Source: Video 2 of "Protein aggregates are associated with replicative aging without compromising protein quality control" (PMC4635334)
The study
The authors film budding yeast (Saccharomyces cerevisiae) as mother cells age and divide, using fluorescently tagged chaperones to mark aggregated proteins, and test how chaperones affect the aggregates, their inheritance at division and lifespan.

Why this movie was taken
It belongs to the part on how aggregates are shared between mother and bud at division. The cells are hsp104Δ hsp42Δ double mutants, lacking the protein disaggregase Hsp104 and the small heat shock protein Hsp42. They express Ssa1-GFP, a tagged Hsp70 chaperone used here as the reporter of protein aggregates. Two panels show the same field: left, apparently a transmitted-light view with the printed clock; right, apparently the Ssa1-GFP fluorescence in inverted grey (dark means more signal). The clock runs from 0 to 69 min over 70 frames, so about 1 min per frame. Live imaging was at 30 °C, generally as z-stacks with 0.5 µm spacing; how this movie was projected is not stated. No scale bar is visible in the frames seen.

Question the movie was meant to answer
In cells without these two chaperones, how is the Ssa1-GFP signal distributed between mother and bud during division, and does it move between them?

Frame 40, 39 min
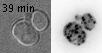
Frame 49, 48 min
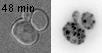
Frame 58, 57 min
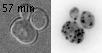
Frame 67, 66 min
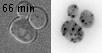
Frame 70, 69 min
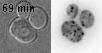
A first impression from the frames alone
Stepwise appearance of a focus inside the mother, in the neck, then deeper in the bud. Frames: strong foci lie just inside the mother at frame 49 while the bud has none distinct. Signal reaches the neck at frame 50, and by frames 52 and 54 foci lie in the bud, including one deeper on the daughter-facing flank. Knowledge: mother retention of aggregates is usual, with tethering and confined diffusion both proposed. Inference: this is the best candidate for mother-to-bud passage, suggesting that small unconsolidated aggregates leak through an open neck. Re-emergence from another depth or local assembly could mimic it.

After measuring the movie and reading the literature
Protein clump may pass into yeast bud
In one dividing yeast cell, a clump marked by Ssa1-GFP appears in the neck and one minute later a similar clump sits in the bud; the paper already presents this very step as mother-to-bud transfer, but such a match in this movie is no more frequent than chance, so the movie alone cannot show that it is the same clump.

The test that matters most, whether the neck focus and the bud focus are the same object, cannot be run on this file, and the substitute came out against the claim. Of 7 frames with a distinct neck or bud-base peak, 2 were followed by a matching bud focus; shuffling gave 2.95 on average (p = 0.86), the reverse direction 3 of 7, and imagined neck foci 8 of 21.

Yeast mothers normally keep their aggregated protein. The source study argues that Hsp42 gathers aggregates into one deposit and that, without Hsp42 and Hsp104, scattered aggregates reach the bud. The first reader picked frames 49-54 as a candidate passage.

The sequence is visible, with corrections. Weak signal lies in the neck at frames 49-50, a compact focus at 51, and a focus of similar strength on the daughter-facing side of the bud at 52-54. Excess light is comparable (690, then 522, 511 and 654). But the bud already held bright foci at 46-48, and the focus barely moves deeper after 52.

Other measurements also fail to support transfer. No loss was found on the mother side (p = 0.70), no gain in lower-bud foci (p = 0.54) or in total bud signal (p = 0.89), and a lower-bud focus is present in 23 of 30 frames. Implanted passages were detected in only 1 of 25 and 3 of 25 trials, so the lower-bud test cannot exclude transfer either. The other tests have no such control. I put real passage of this one focus at about 55%, resting mainly on the ordered positions, the similar brightness and the authors' population count. Mislinking is the main rival (33%), then local assembly in a bud whose signal is rising throughout.

The paper reports the event directly. Figure 8A shows the same cell; its 10 and 11 min panels match frames 51 and 52, with arrowheads for aggregates relocating to the bud. The text gives 53 of 61 divisions, no biased movement back, and foci in more than 65% of double-mutant buds. The idea that uncollected aggregates are less well retained is also the authors' conclusion.

Video 1, with another reporter and both chaperones, shows a focus kept by the mother, a contrast but not a matched control. Passive against factor-dependent retention is debated elsewhere (PMC4117435; PMC4347614) and cannot be settled by one step in one cell.

This is therefore a re-observation of a published panel. What is added is only a caution, for this one movie: among crowded foci filmed once a minute, linking by eye across the neck is no better than chance. It does not test the authors' other divisions.

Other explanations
1. Mislinking of different foci (about 33%). For: linking no better than chance (2 of 7; 8 of 21 for imagined foci), crowded foci, 1 min sampling, 5 px jump. Against: similar brightness, ordered positions.
2. Local assembly or Ssa1 recruitment in neck or bud (about 10%). For: whole-bud signal climbs from 6,624 to 20,671 over frames 37-70; Ssa1-GFP reports binding. Against: compact neck focus precedes the flank focus.
3. Depth or projection effect (about 2%). For: the movie's projection is not stated. Against: Methods describe scoring in maximum projections of the whole cell, not explicitly for this movie.
4. Passive diffusion or active transport: cannot be separated from one step.
5. Bud-to-mother movement: not favoured here, but backward links (3 of 7) are as common as forward links (2 of 7), so direction is not established by this movie.

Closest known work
PMC4635334 (source, opened) is nearest: same strain, cell, frames and interpretation. Nothing biological is left as new; the only addition is a chance rate for linking in this one movie.
PMC4117435 (opened at passages): passive diffusion versus factor-dependent retention for Htt103Q and heat-induced aggregates; sir2 mutants pass more to daughters. Other reporters and mutants.
PMC4347614 (opened at passages): model of partitioning through the neck, including recrossing at the neck; quotes 0.001 um2/s for Hsp104-marked aggregates. Theory, not this mutant.
PMC6813348 (opened at passages): mentions asymmetric inheritance as background and lists the source among its references.
PMC4061010 (abstract only): aggregate fusion aids asymmetric segregation; abstract describes fission yeast and modelling.
PMC3237388 (Zhou 2011, motility of Hsp104-associated aggregates): not available.

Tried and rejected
Watershed segmentation failed in several frames (49, 51, 58, 60, 66: neck or bud assigned to mother), so fixed moving boxes were used. The automatic neck-row estimate in a check was wrong before about frame 51 and was not used. Bud signal steps at frames 47 (+1,105) and 51 (+1,292) in a check suggested packets arriving, but neck-focus frames showed no extra bud signal (680 against 903 on average, p = 0.89). The broader neck threshold of a check (10 frames) was tightened to distinct peaks (7 frames). The implanted-passage control failed (1 of 25, 3 of 25), so the lower-bud gain test is not used as evidence of absence. Seven literature searches found nothing closer than the source.

